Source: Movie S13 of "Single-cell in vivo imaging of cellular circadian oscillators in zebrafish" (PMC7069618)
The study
The authors made a zebrafish line in which the promoter of the clock gene nr1d1 drives VNP, a destabilised nuclear Venus fluorescent protein, and use it to follow clock gene expression in single cells of living larvae.

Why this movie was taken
It is one of six fish (xops fish 3) from a cross of Tg(nr1d1:VNP) with Tg(xops:nfsB-mCherry), which labels rod-like cells red. Green is taken to be VNP; no red is evident in the first and last frames, so whether mCherry is displayed is unsure. Two-photon stacks of the pineal gland, dorsal view, under a 12 h/12 h light–dark cycle. Seven panels, left to right: 3.5, 4.0, 4.5, 5.0, 5.5, 6.0 and 6.5 days postfertilization (half days at dusk, whole days at dawn). The 60 frames appear to step through depth, not time; direction, step size and scale are not given. Stacks were computationally aligned, which probably explains the slanted black borders.

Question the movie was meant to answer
How does reporter signal in individual pineal cells compare across ages and between dawn and dusk, and does it depend on cell type?

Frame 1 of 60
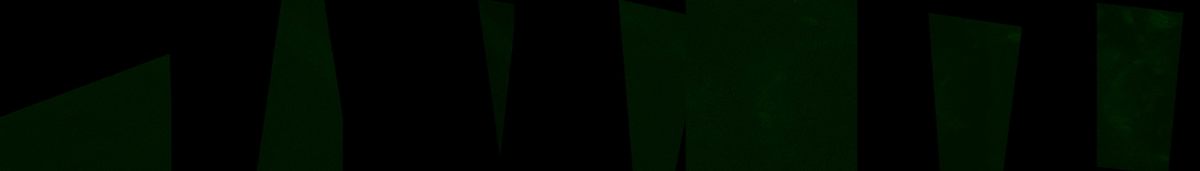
The zebrafish pineal is a small, light-sensitive clock organ on the roof of the forebrain. Its rod-like and cone-like photoreceptors detect light directly and carry their own circadian oscillators, which drive nightly melatonin production. In each oscillator, Clock–Bmal complexes activate E-box genes including nr1d1, whose protein represses bmal1 in turn. In this line the nr1d1 promoter drives VNP, so a cell's nuclear brightness reports recent promoter activity, and because VNP is destabilised it can fall as well as rise within a day. In other work on zebrafish larvae, nr1d1 expression is generally highest around dawn. The experiment asks whether individual cells follow that rhythm from 3.5 to 6.5 days, as the larval clock matures under light–dark cycles, and whether rod-like cells behave differently.

This plane, at one end of the stack, shows no distinct round nuclei at any age. The four youngest samples give almost uniform background, while faint, irregular patches at 5.5, 6.0 and 6.5 days are probably tissue autofluorescence or out-of-focus signal at the edge of the gland. They occur at both dusk and dawn, and alignment has cut each stack differently here, so they say nothing yet about clock phase. Later frames will show other depths, not later times.

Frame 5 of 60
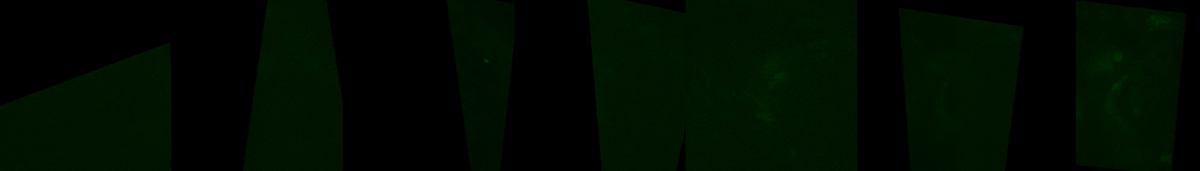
The focal plane is moving through tissue at the edge of the gland, and structure is coming into focus unevenly across ages. At 5.5, 6.0 and 6.5 days a curved band lies in a similar place and persists from plane to plane, so it is probably the same anatomical feature seen on successive days, perhaps tissue bordering the pineal. At 5.5 days it breaks into compact patches, and at 6.5 days one roundish spot beside it strengthens. These could be the first nuclei carrying VNP, but skin cells or autofluorescent tissue would look similar.

The band is fainter at 6.0 days (dawn) than at the flanking dusks. That does not yet argue against a dawn peak in nr1d1 expression, because the source is uncertain and the tilted stacks may not sample matching depths.

The four youngest samples still lack clear nuclei. The point that sharpens at 4.5 days is isolated and small, so it may be a granule rather than a clock cell.

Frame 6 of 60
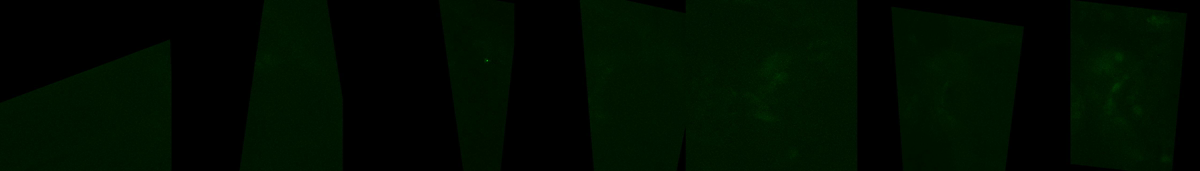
The tissue is essentially unchanged one plane further on, and no sample yet shows a clear population of round, VNP-bearing nuclei. The curved band and its patches remain in place at 5.5, 6.0 and 6.5 days, which fits a continuous structure at the gland's edge better than separate clock cells. It is still strongest at 6.5 days and faintest at 6.0 days, but with its source unknown this cannot be read as nr1d1 promoter activity or as a dawn–dusk difference.

The small point at 4.5 days is still present, so it is a real object rather than single-plane noise. It remains much smaller than the roundish spots at 6.5 days and has no labelled neighbours, so a granule or other autofluorescent body is still more likely than a nucleus. The lack of nuclei at the younger ages probably reflects where these planes lie, and does not show that their clocks are silent.

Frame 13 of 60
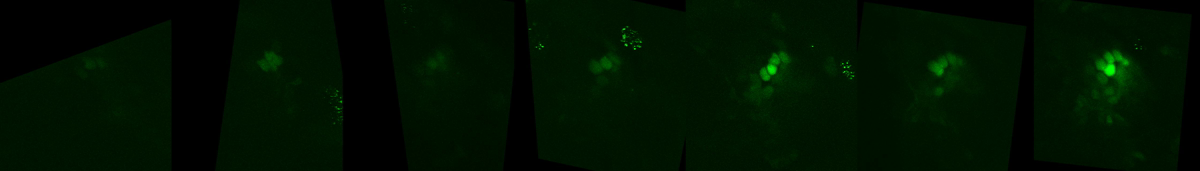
The focal plane has entered the pineal, and its clock cells now appear as a compact group of rounded, VNP-bearing nuclei. They are crisp at 4.0, 5.0, 5.5, 6.0 and 6.5 days but still blurred at 3.5 and 4.5 days. At 5.5, 6.0 and 6.5 days the rounded haze above the curved band was out-of-focus nuclei, because it sharpens into this group. The band itself does not: it stays a crescent beside the nuclei and fades as they come into focus, so it probably belongs to tissue covering the gland.

The cells differ within one plane: at 6.5 days one nucleus far outshines the neighbours touching it. That suggests unequal nr1d1 promoter output, perhaps by cell type or maturity, although no rod-like marker is visible to test this.

Through 5.0 days the dawn groups outshine the dusk groups, as a dawn peak predicts. The dusk groups at 5.5 and 6.5 days, however, exceed 6.0 days. Rising expression with age or unmatched depths could explain this, so deeper planes are needed.

Clusters of tiny points outside the gland are probably autofluorescent granules in pigment cells.

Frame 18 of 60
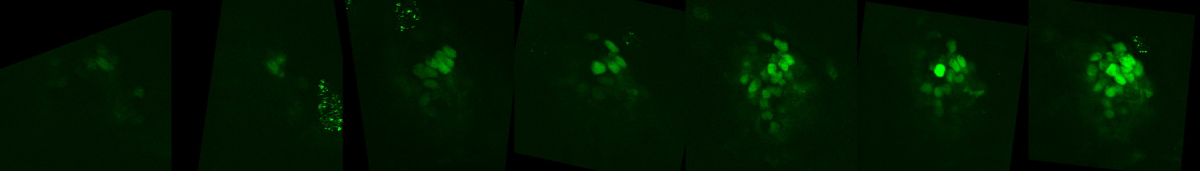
The section has moved further into the pineal, and many more clock cells come into view because of depth, not because they switched on the nr1d1 promoter during the interval. At 5.5 and 6.5 days, roughly twenty VNP-bearing nuclei now spread around the first compact group. Fewer are seen at 6.0 days, and 3.5 days remains faint.

One nucleus strongly outshines its neighbours at 6.0 days, and a similarly dominant one lay in much the same place within the group at 5.5 and 6.5 days. It is probably the same cell, holding high promoter output through dusk, dawn and dusk, although display saturation could hide its rhythm. Its neighbours appear dimmer at dawn, so the cells may differ in baseline as well as in daily amplitude.

The 4.5-day group now exceeds the 4.0-day one, so my dawn-over-dusk ordering partly reflected unmatched depths. Brighter, more numerous nuclei at older ages fit a developmental rise in nr1d1 expression, pending the remaining depths.

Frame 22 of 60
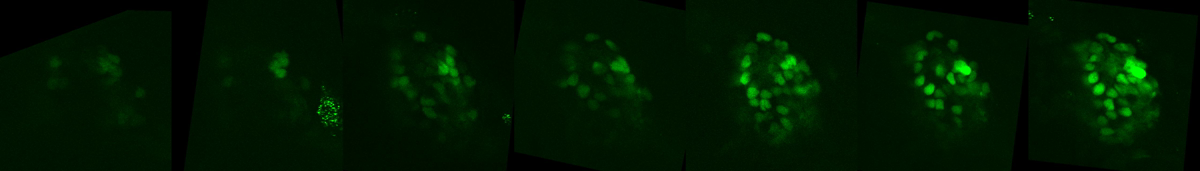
The section has reached a level where the pineal's clock-cell nuclei form a ring around a dimmer centre, clearest at 5.5, 6.0 and 6.5 days and fainter at 4.5 and 5.0. This fits a gland organised as a vesicle, in which photoreceptors send their outer segments toward a central lumen while their nuclei lie further out, though the lumen itself is not labelled.

At 6.0 days the dominant nucleus leaves focus as another, at the gland's flank, brightens. A near-saturated one comes into view in a similar place at 6.5 days. Several cells therefore have high nr1d1 reporter levels. The flank nucleus lies well apart from the first dominant one, so it is a second high-output cell and does not undo the matching of the first across ages.

With similar rings now visible, nuclei look brighter at 4.5 and 5.5 days than at 5.0, and 6.0 remains below 6.5. This hints at higher VNP at dusk on top of a developmental rise. If real, delayed VNP accumulation may contribute. The sparse nuclei at 3.5 and 4.0 days fit immaturity or unmatched depth.

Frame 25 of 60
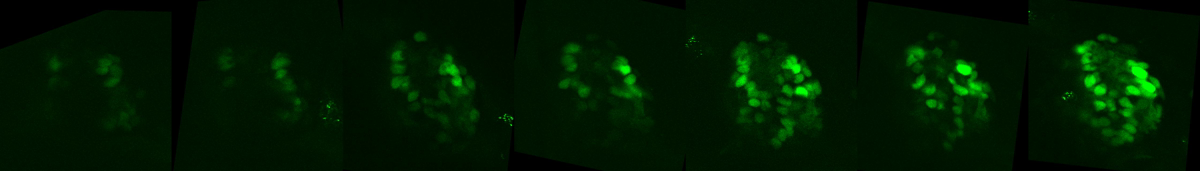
The pineal's clock cells now line both sides of a wider dim centre, which supports a vesicle with nuclei around a central space. At 5.5 and 6.0 days the ring continues into a narrow file of nuclei at one end of the gland.

At 4.0 days a second, faint group comes into focus opposite the first, whose cells now extend as a chain; 3.5 days has a similar two-sided layout. Because these samples share the older anatomy here, unmatched depth explains their sparse labelling less well, and low nr1d1 promoter output in immature cells explains it better. Dusk at 3.5 days is no brighter than dawn at 4.0, whereas 4.5 and 5.5 days still exceed 5.0, and 6.0 stays below 6.5. One possibility is that daily variation emerges on top of a developmental rise.

At 6.5 days a second very bright nucleus sharpens beside the first. Bright nuclei also mark this flank from 4.5 to 6.0 days, so high-output cells may cluster there, but without visible mCherry their type is unknown.

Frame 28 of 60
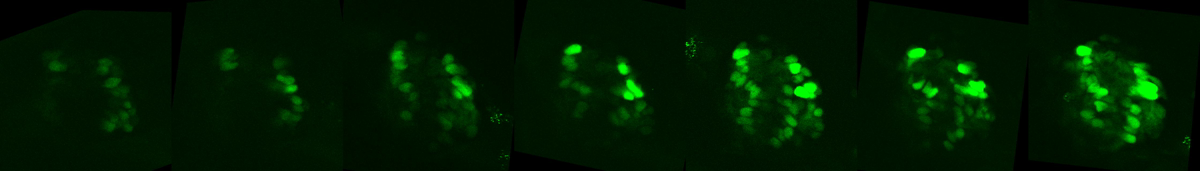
The pineal's high-output cells are not confined to one flank. At this depth a very bright VNP-bearing nucleus sharpens at the opposite corner of the ring at 5.0, 6.0 and 6.5 days, with weaker counterparts at 4.5 and 5.5, so my suggestion that such cells cluster on one side was too narrow. On the original flank, intense nuclei now merge into one patch at 5.5, 6.0 and 6.5 days, where clipping prevents ranking them.

The corner position is probably occupied by the same cell at each age. If so, its VNP is at least as high at dawn (5.0) as at the flanking dusks, while most other cells in the ring remain dimmer at 5.0 and 6.0. The dusk-high pattern I described therefore does not hold for every cell; clock cells may differ in phase or amplitude, although small focus mismatches could mimic this.

At 3.5 and 4.0 days, the chains sharpen but stay dim, which still fits low promoter output in immature cells.

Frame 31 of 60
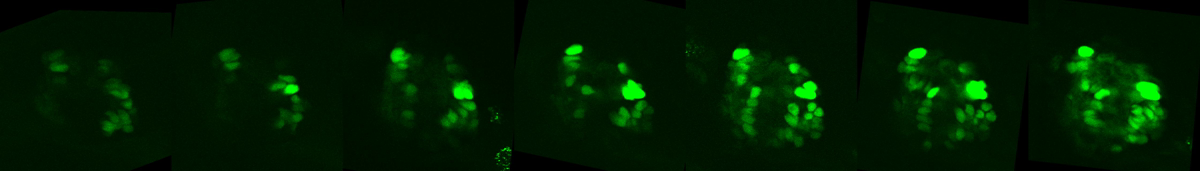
The pineal's most active clock cells now show up at younger ages. As the plane deepens, one nucleus at 4.0 days sharpens well above its neighbours, on the same flank that carries the intense nuclei from 4.5 to 6.5 days, while 3.5 days has no equivalent here. Low promoter output at 4.0 days is therefore not uniform: probably a few cells raise nr1d1 expression early and the rest follow, though a dawn-high rhythm in that cell would look the same.

The corner nucleus strengthens to clipping at 5.5 days, matching its dawn appearance. Its weaker dusk signal at that age was thus largely a focus effect and no longer supports a distinct phase. At 4.5 days it brightens too but stays below clipping even where it is sharpest, so if it is the same cell its VNP may still have been rising with maturation.

Beside the intense flank cells, a cluster of moderate nuclei resolves, so the gland wall is several cells deep there. These unclipped cells are dimmer at 6.0 days than at 5.5, consistent with higher VNP at dusk, and are better candidates for judging rhythm.

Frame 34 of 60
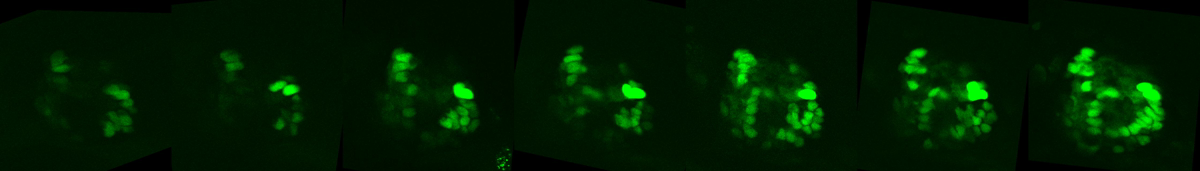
At this depth the pineal's clock cells form an almost closed ring at 6.5 days. Many of their elongated nuclei point toward the dark centre, and new ones join the two sides at one end. This strengthens the reading of an epithelial vesicle whose photoreceptors face a lumen, though neither is labelled.

As the dominant corner nucleus leaves focus at 5.0 to 6.5 days, a stack of moderate nuclei resolves beneath it. High-output cells thus sit directly beside ordinary ones, so a shared environment alone is unlikely to set VNP level; cell type might, but no mCherry is visible to test this.

At 4.0 days a second flank nucleus now rivals the one noted before, so at least two cells have high reporter there. Both exceed their likely counterparts at 3.5 days, while the cells farther along that flank do not, consistent with uneven maturation or different daily phases. Moderate ring cells remain dimmer at 6.0 days than at 5.5 or 6.5, which again favours higher VNP at dusk.

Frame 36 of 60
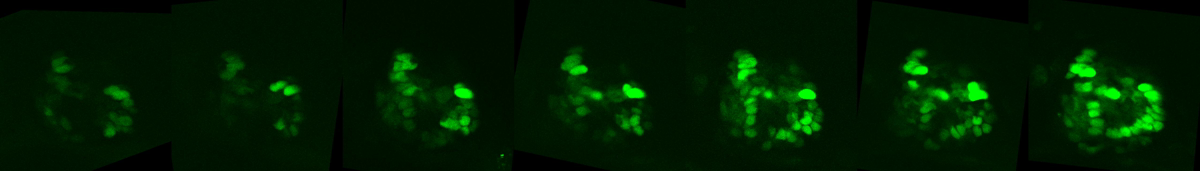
More high-output clock cells come into focus in the pineal. At 6.5 days, a nucleus in the bridge joining the two sides of the ring rises to near clipping, and another does so low in the corner stack I had called moderate. That stack therefore mixes high- and low-output cells. On the opposite flank, the merged patch separates into two distinct nuclei, so at least part of its intensity came from two neighbouring cells.

The newly bright corner nucleus has likely counterparts at 5.0 and 6.0 days but weaker ones at 4.5 and 5.5. This again looks dawn-high, but the earlier corner cell gave the same impression before focus explained it, so deeper planes must decide.

Along one wall at 6.5 days, four adjacent nuclei keep the same graded brightness through successive planes. Focus alone is therefore less likely to explain the difference, and their VNP levels probably do differ. The 3.5- and 4.0-day glands remain sparse and dim.

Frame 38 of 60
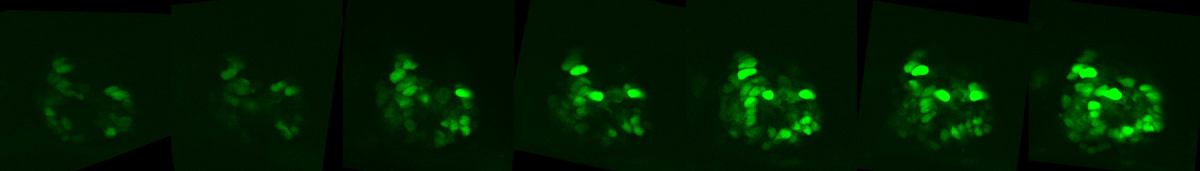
The pineal's high-output cells recur at matching positions across ages, probably because the same cells are being sectioned each day. The bridge nucleus, already intense at 6.5 days, now has bright counterparts at 5.0, 5.5 and 6.0 days but only a faint one at 4.5. If these are one cell, its VNP rose between 4.5 and 5.0 days and then stayed high at both dawn and dusk, although clipping could hide a daily swing and focus may still differ at 4.5.

The lower corner nucleus has brightened at 5.5 days to near its dawn level, so its dawn-high appearance was again largely a focus effect; only 4.5 days remains weaker, which fits maturation better.

At 6.5 days, the upper of the four wall nuclei strengthens while the lower ones blur, so focus contributes more to that gradient than I allowed. The 4.0-day flank pair fades with depth toward the 3.5-day level, and both young glands remain dim.

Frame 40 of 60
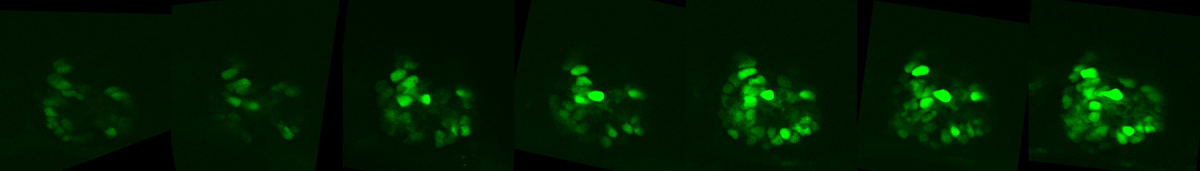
The bridge cell also has high VNP at 4.5 days: its nucleus, faint two planes ago, has sharpened to near clipping at the position held by the intense nucleus from 5.0 to 6.5 days. My inferred rise between 4.5 and 5.0 days was therefore largely a focus effect. At 4.0 days, small nuclei come into focus nearby but stay much dimmer, and 3.5 days has no clear equivalent, so any strong increase in this cell probably came between 4.0 and 4.5 days. That interval runs from dawn to dusk, so maturation and daily phase cannot be separated.

At 6.5 days the bridge cell's signal tapers toward the gland wall. Since VNP is nuclear, this is probably an elongated or overlapping nucleus, though some reporter in the cell body is possible.

Moderate nuclei across the ring remain dimmer at 6.0 days than at 5.5 or 6.5, while the bridge cell stays clipped at all three, so its rhythm cannot be judged.

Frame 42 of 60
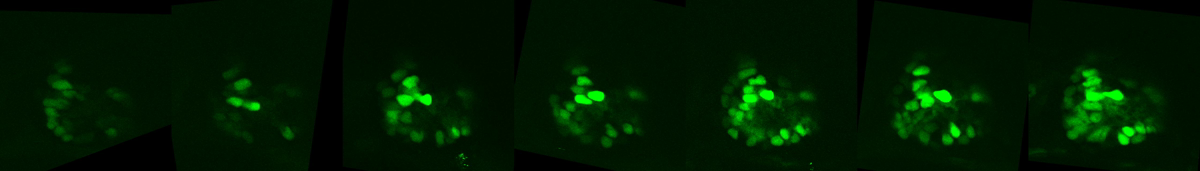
The bridge cell probably already has high VNP at 4.0 days, because a nucleus at its position has sharpened from dim to near clipping, with a bright neighbour on its wall side. My inferred increase between 4.0 and 4.5 days was therefore largely a depth mismatch. At 3.5 days no nucleus here matches it, so an earlier rise is possible, but each cell must be compared at its own brightest plane.

The bridge cell appears to be one of a pair of high-output cells. At 5.0 and 6.5 days its wall-side neighbour also rises to near clipping, and similar pairs lie at 4.0 and 4.5 days. At 6.5 days the taper runs into this second nucleus, so overlap may explain part of it. A faint mesh around dark gaps in the gland's interior suggests that some reporter also fills cell bodies or processes, though scattered light could contribute. Clipping still prevents a dawn–dusk comparison for the pair.

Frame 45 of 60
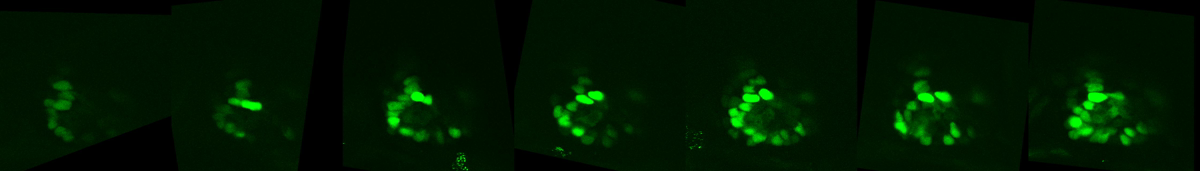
The pineal's deeper wall brings in another set of high-output clock cells, on the flank opposite the corner pair. At 6.5 days a round nucleus there rises steadily to near clipping as the corner pair fades. Bright nuclei also sharpen on this flank from 4.5 to 6.0 days, at both dusk and dawn, so no consistent phase pattern emerges. Those at 4.0 days stay dim, and the chain at 3.5 days is only moderate, which still fits maturation if depths match.

At 6.5 days the bridge cell loses its clipped signal and its taper dims with it, while the wall-side nucleus stays saturated. The taper therefore probably belongs to the bridge cell, and I gave overlap too much weight; it could be an elongated nucleus or reporter in the cell body. A branched patch inside the gland strengthens as that nucleus dims, so scatter from it is an unlikely source. Reporter-filled processes or an unfocused cell remain possible.

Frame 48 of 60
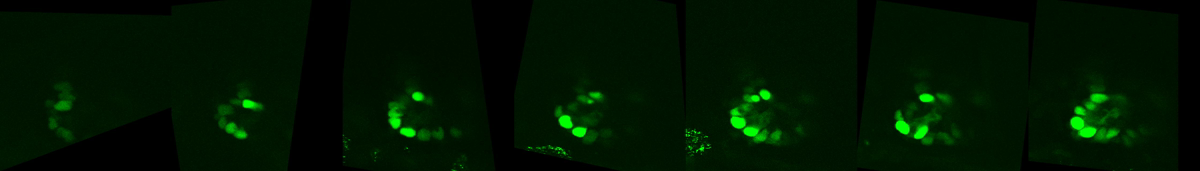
The gland's deeper flank holds a pair of adjacent high-output clock cells. At 6.5 days the neighbour of the round nucleus rises plane by plane to clipping, and similar pairs sharpen from 4.5 to 6.0 days. Because they are intense at both dusk and dawn, these cells probably keep high nr1d1 reporter throughout, although clipping could conceal a daily swing.

At 4.0 days two nuclei in a similar place also brighten markedly, so I was wrong to read this flank's dimness there as immaturity; depth explained part of it. At 3.5 days the chain fades without a matching pair, which fits lower promoter output only if its remaining planes lack one too.

Inside the gland at 6.5 days, the branched patch resolves into thin converging strands while the wall-side bridge nucleus loses its clipped signal. This favours reporter in cell processes reaching into the interior over an unfocused nucleus, although neither the cell type nor the lumen is labelled.

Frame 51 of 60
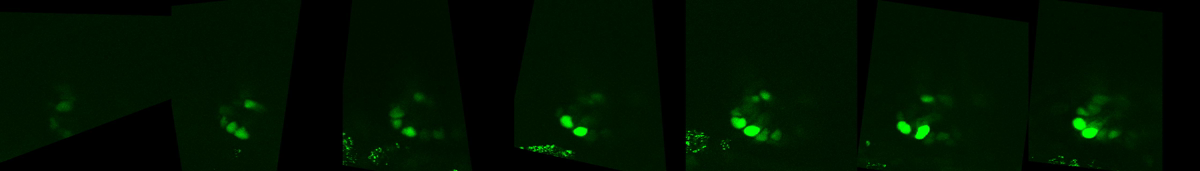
The section is leaving the deep side of the pineal, and the ring of clock cells dwindles to the high-output flank pair and a few neighbours. Most nuclei fade together through successive planes, as cells passing out of focus would, so this is not VNP loss. From 5.0 to 6.5 days the pair stays intense at dawn and dusk. At 6.0 days one member grows rounder while its partner shrinks, so the two are centred at slightly different depths.

The 4.5-day pair drops below clipping while the 5.0-day pair remains near it, but both were clipped three planes ago, so this is no evidence of a dawn peak.

Thin strands inside the gland are present at 5.5 and 6.0 days as well as 6.5, and fade over these planes. Their recurrence on successive days strengthens the reading of reporter in cell processes.

At 3.5 days no pair appears, but the alignment edge now cuts close to where it should lie, so my test for low promoter output there is weaker than I implied.

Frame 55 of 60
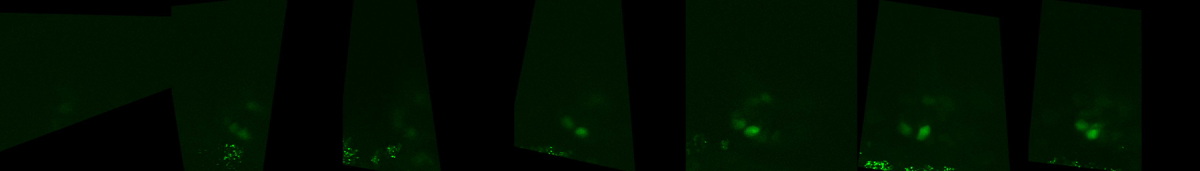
The pineal's clock cells are leaving focus at every age, and their smooth, shared fading again marks the gland's deep edge, not VNP loss. The high-output pair fades in the same order from 5.0 to 6.5 days, one member losing clipping first while the same-placed partner outlasts it. This repeated arrangement supports these being the same two cells followed day after day, both with high reporter, the partner probably lying deeper or holding more VNP.

Both members are now below clipping, and 5.5, 6.0 and 6.5 days look similarly bright. That gives no sign of a large dawn–dusk swing, although out-of-focus brightness depends heavily on depth.

At 6.5 days the wedge on the pair's inner side outlasts most neighbours and shrinks to a compact patch. Part of the signal I assigned to cell processes may therefore be a third nucleus or a cell body.

At 3.5 days the last nuclei nearly vanish with no pair seen. At 4.0 days the granules outside the gland grow more numerous as nuclei fade, which fits a separate tissue layer.

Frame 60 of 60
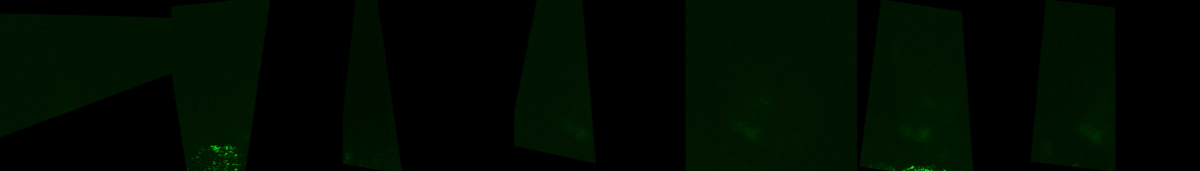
The plane has passed beyond the pineal's clock cells. The high-output flank pair fades steadily to a haze from 5.0 to 6.5 days, and nuclei at 3.5 and 4.0 days vanish, as expected below the gland and not as VNP loss. The partner's lead over its neighbour narrows as both blur, but at every age from 4.5 days it entered and left focus one to three planes after its neighbour, so it does lie deeper. The wedge at 6.5 days merges into the same haze, leaving its identity open. Granules at 4.0 days stay crisp and rearrange from plane to plane while the nuclei disappear, which supports a separate, probably pigmented tissue.

Across the whole stack, VNP differs strongly between neighbouring cells, and similarly placed cells stay bright at dawn and dusk from about 4.5 days. Weaker young glands fit a developmental rise. Comparing matched unclipped nuclei each at its own brightest plane, 28 of 29 rise from 5.0 to 5.5 days, 23 of 32 fall by 6.0 and 26 of 27 rise again by 6.5. That supports a dusk-high VNP swing that depth mismatch does not easily explain. Without visible mCherry, cell type remains untested.

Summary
The zebrafish pineal is a light-sensitive clock organ whose photoreceptors carry their own oscillators. VNP reports recent nr1d1 promoter output in each cell's nucleus. The 60 frames step through depth, so nuclei appearing or fading reflects focus; change with age comes only from comparing the seven samples. Clock-cell nuclei are clear by frame 13, form a ring around a dim centre by frame 22, are most extensive around frames 28–40, and are gone by frame 60. This fits an epithelial vesicle around a lumen, though the lumen is unlabelled. At 3.5 and 4.0 days labelled nuclei are few (about 30 detected) and mostly dim, although a few cells are already intense at 4.0. About 60 are detected at 4.5 and 5.0 days, and 6.5 days has the most and brightest nuclei. Neighbouring cells differ strongly, and similarly placed high-output cells recur at dusk and dawn. Cell differences are the largest effect. From 4.5 days a daily swing, similar in size to the rise from one dusk to the next, is visible in most unclipped cells.

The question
The movie answers it partly. Reporter signal rises with age, but in steps and unevenly between cells. Among matched unclipped nuclei, each at its own brightest plane, the median rises about 1.8-fold from dawn at 5.0 to dusk at 5.5 days (28 of 29 cells up), falls to about 0.75 at dawn on 6.0 (23 of 32 down) and rises 1.7-fold by dusk at 6.5 (26 of 27 up). The fall from 4.5 to 5.0 days is weaker (16 of 24 down). This is a dusk-high VNP swing on a developmental rise. Three other fish kept in light–dark cycles also rise from 5.0 to 5.5 days, and two of them clearly fall by 6.0; one fish raised in darkness rises without that fall. Larval nr1d1 mRNA peaks near lights-on [PMC3585402], so delayed VNP accumulation probably makes the reporter lag, though this movie does not test that. A minority of cells rise through dawn. There are only two time points per day, and the brightest cells are clipped, so their rhythm cannot be judged. Dependence on cell type is not answered, because no mCherry is visible in any frame.

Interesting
1. High-output cells recur at the same positions, including the bridge and deep-flank pairs (frames 38–55). They may be a stable subtype or early-maturing cells. I am confident that the positions recur, less so that the cells are identical. Photoconverting single nuclei and imaging without saturation, with rod and cone markers, would test this.

2. The two-sided groups at 3.5–4.0 days become a nearly closed ring by 6.5 days (frame 34). Existing cells may switch on nr1d1, or new cells may join. Confidence is moderate, since single cells at 4.0 days come into focus several planes away from their older counterparts. A constitutive nuclear label with continuous tracking or EdU would separate these.

3. Thin strands appear inside the ring at 5.5, 6.0 and 6.5 days (about frames 42–49). Reporter may leak into processes reaching a lumen, which would matter for nuclear quantification. Confidence is low, because blurred nuclei or scatter could look similar. Membrane and outer-segment markers at higher resolution would test it.

